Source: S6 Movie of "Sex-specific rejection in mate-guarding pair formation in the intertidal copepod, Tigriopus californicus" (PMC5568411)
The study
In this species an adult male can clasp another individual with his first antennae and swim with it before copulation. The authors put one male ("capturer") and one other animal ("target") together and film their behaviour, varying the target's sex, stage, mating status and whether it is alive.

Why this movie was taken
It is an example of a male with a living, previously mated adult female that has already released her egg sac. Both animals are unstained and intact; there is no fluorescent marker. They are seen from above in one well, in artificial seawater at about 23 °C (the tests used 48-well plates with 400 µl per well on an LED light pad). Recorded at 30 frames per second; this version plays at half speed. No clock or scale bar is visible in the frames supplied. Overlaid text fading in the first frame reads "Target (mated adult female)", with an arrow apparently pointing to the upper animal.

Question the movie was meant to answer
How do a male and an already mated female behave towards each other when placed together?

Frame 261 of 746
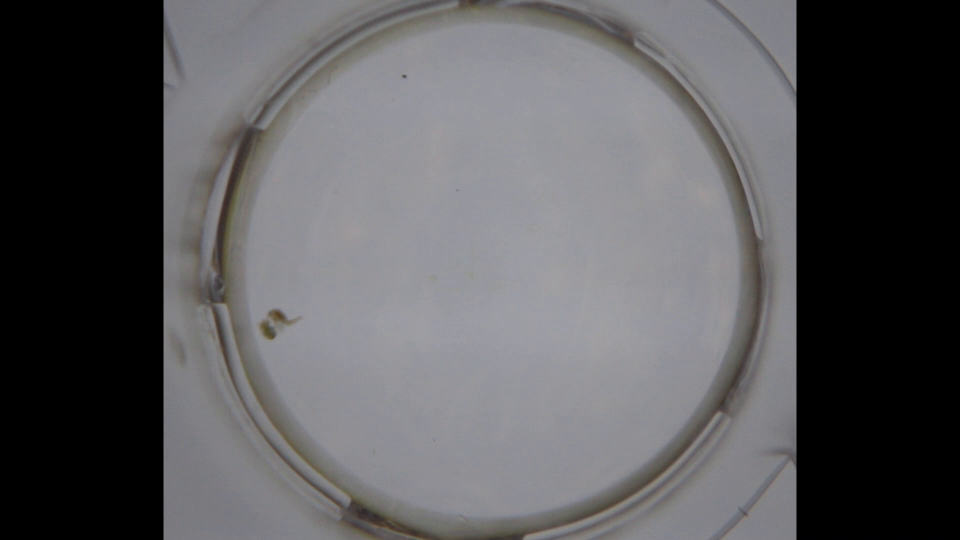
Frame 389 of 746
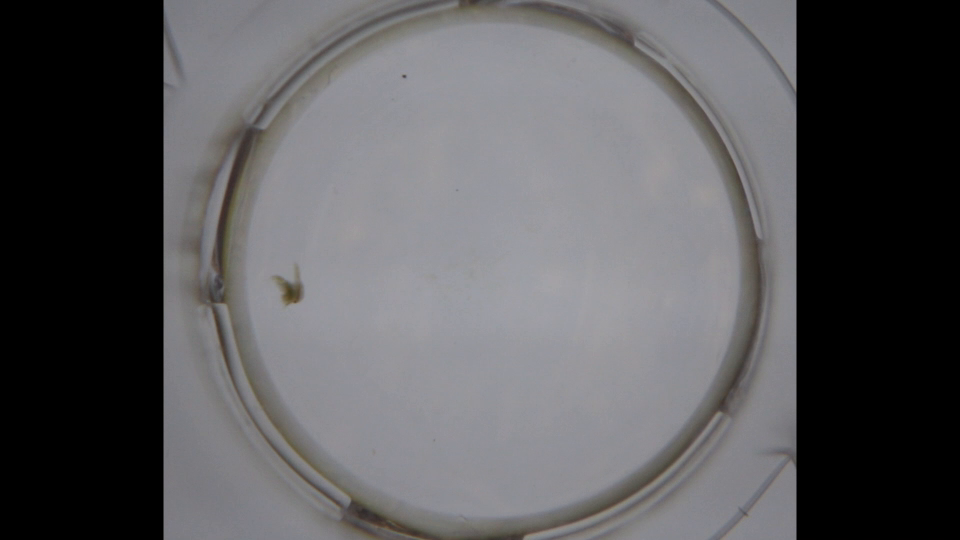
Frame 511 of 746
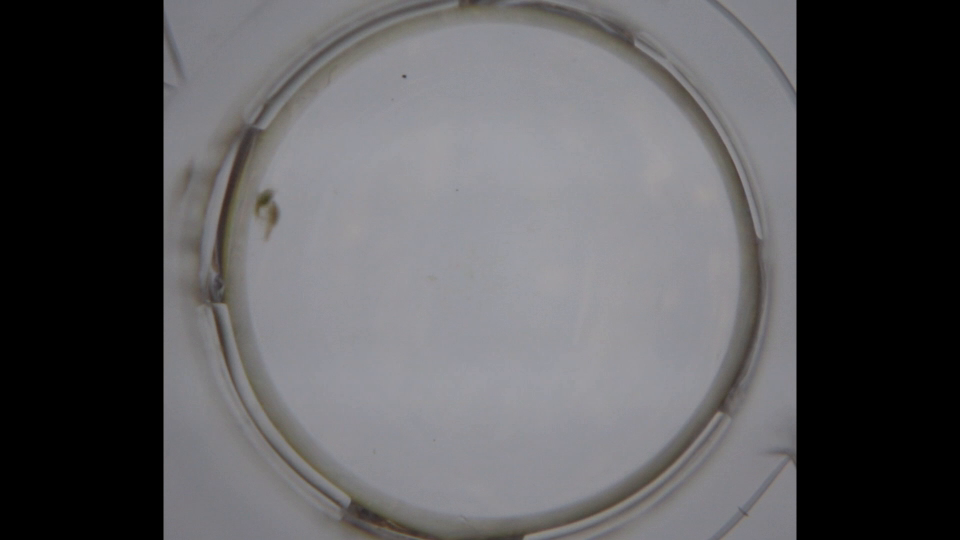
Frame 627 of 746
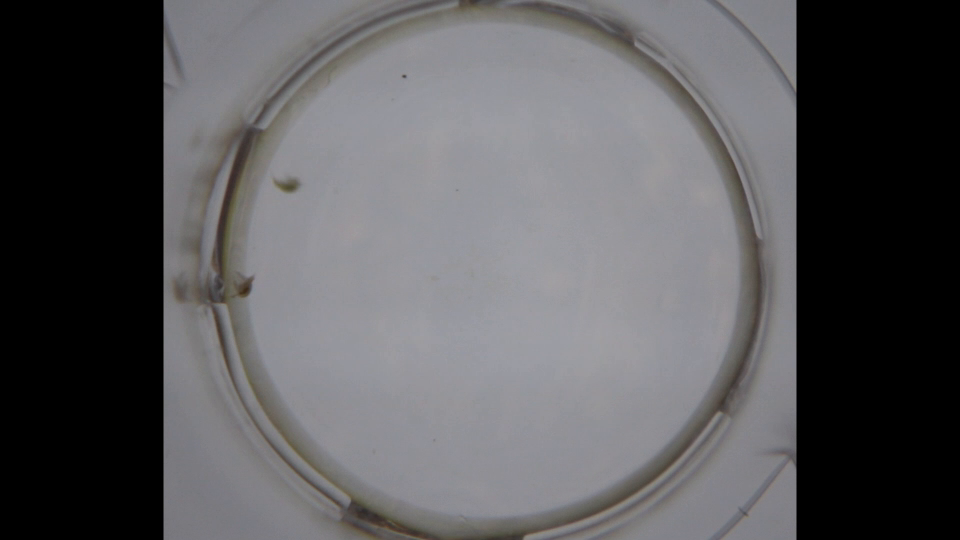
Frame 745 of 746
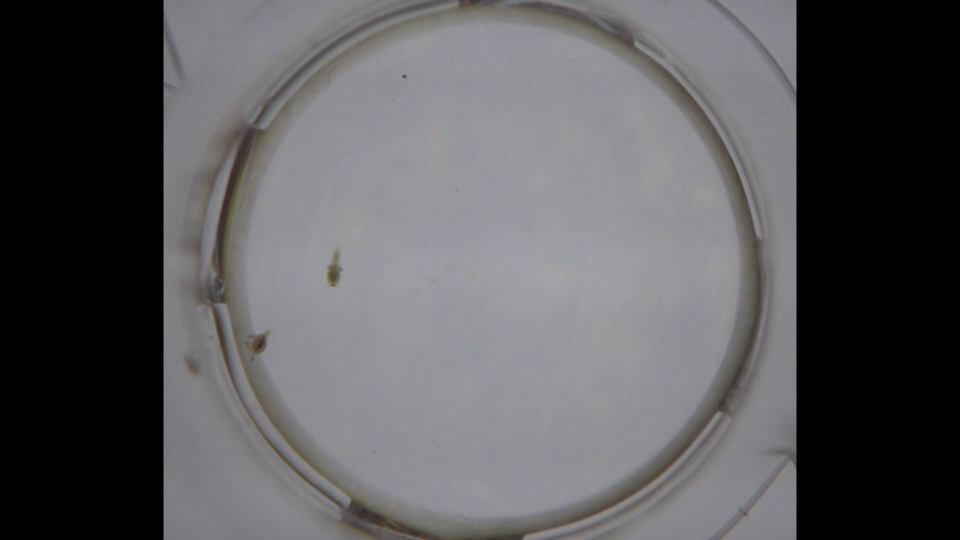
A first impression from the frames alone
The male makes the fast exit while the supposedly resisting female stays put. Seen: the pair is together at 532. By 553 the female is still at the wall and the male is more than two body lengths away in open water with his antennae spread. The notes place the shift within a tenth of a second. Inference: a female breaking free would be expected to be the one that leaves. The male's departure could be a powered escape jump, meaning he released her, or a passive fling from her trunk recoil, or recoil when a loaded grip slipped. These have opposite meanings for who rejects whom.

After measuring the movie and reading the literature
Male, not the rejecting female, darts away first
In the one filmed example of a mated female copepod coming free of a male, it is the male that darts away, about 1.7 mm in under a tenth of a second, just after the two bodies have come apart, while the curled-up female hardly moves; the paper's cartoon draws the opposite.

This report rests on one event. It is the only filmed separation of a male and a mated female in this paper, and at 30 frames per second neither leg strokes nor the opening of the male's antennae can be seen.

What is seen. The first reader noticed that the male shot into open water while the female remained near the wall. That is correct. The slow-motion frames match the real-time S5 file one-to-one, so the event can be followed in 33 ms steps. Colour in open water and visible antennae identify the leaver as the male, though colour is unreliable close to the wall. The pair first tumbles fast, often curled. At frame 537 they lie side by side, the female a compact ball. In the next frame the male appears twice in one exposure: almost still, 15 px from where he was and clear of her body, then as a thin curved streak. One frame later he is about 78 px (about 1.7 mm) away, and rests there for about 0.8 s. Meanwhile she moves 2.4 px. She stretches out three to four frames later and only then swims.

What is inferred. The streak is narrow and bends by roughly 40 degrees, so he travelled along his own axis. When the female later jumps alone, far from him, her streaks have the same narrow form. With the pause beforehand, this favours a self-powered jump, at a speed, at least about 70 mm/s, normal for the species. Against it, he slows along the streak, as a thrown body would, and in the preceding step the two animals shift in opposite directions, as in a push or slip. Trunk recoil is unlikely, because she was still curled.

What is untested. The reader's larger point, that his departure reveals who rejected whom, does not follow. The jump came after the bodies had parted. Whether he let go or was shaken off is hidden in the preceding blur.

Other movies. In the one male-male separation (S3/S4) the presumed capturer also moves first, but the target darts away one frame later, so the female's stillness does not repeat. With a virgin female (S1) the pair stays together.

The paper already says the male is 'detached' and 'releases her'. Its Fig 7, however, draws the mated female escaping and the male left behind; this example shows the reverse at separation. None of the figures viewed scores who leaves. What remains new is small: one measured case, an ordinary copepod jump, and a caution about the cartoon. High-speed filming of several pairs would decide it.

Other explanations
Cause of the fast 78 px phase:
1. Powered jump by the male (about 0.75), see above.
2. Fling by the female's trunk extending (about 0.05). For: slowing path. Against: she is compact until f341-342, and he paused first.
3. Mutual push-off or slip of a loaded grip (about 0.12). For: opposite small shifts from f337 to f338, slowing path. Against: 78 px for him against 2.4 px for her, after a pause, along a bend.
4. Identity swap, splice or frame-blending (about 0.05). For: colour ratio varies with position. Against: open-water colour, antennae, matching S5 frames; the still image in f338 is not at his f337 position and the streak is continuous.
5. Other (about 0.03).

Who ended the hold, a separate and untested question:
a. She shook free and he then jumped (about 0.5). For: violent tumbling and curling just before. Against: not resolved.
b. He opened his grip, spontaneously or in response to her struggle, and left (about 0.35). For: he leaves and she does not flee. Against: release not visible.
c. Collision or slip with neither deciding (about 0.15). For: fast tumbling near the wall.

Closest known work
Nearest opened: PMC5568411, the source (text and figures). Same: rejection by mated females, male 'detached' or releasing her. Differs: its cartoon has the female escaping, and departure is not analysed.
PMC13725759 (opened at passages): T. californicus hops up to 68 mm/s and escape jumps of mean 80.6 mm/s near suction. Same species and similar speed; no mating pairs.
PMC6375921 (search abstract only): male mosquitoes actively displaced by female kicks, on high-speed video. Same question, different animal.
PMC10784515 (search abstract only): Oithona escape performance by sex, not separations of guarding pairs.
Left as new: one measured instance (1 of 1) of the capturer, not the target, making the jump after a failed hold. Seven searches found no such description for Tigriopus; paywalled work was not reachable.

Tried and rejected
- Using speed decay to separate fling from jump: the fast phase lasts about 1.5 frames and both predict the slowing seen.
- Using S5 as a replicate: same event.
- Confirming S3 identities by colour: both are males; only dorsal clasping posture suggests the capturer.
- The generic step-size tracker: it loses animals near the wall, so its 94-121 px 'steps' are tracking losses.
- S1 blob tracking: 317 frames give one blob, 26 give two, at most 58 px apart (f352), probably the wall reflection visible around f355; the frames viewed show no separation.

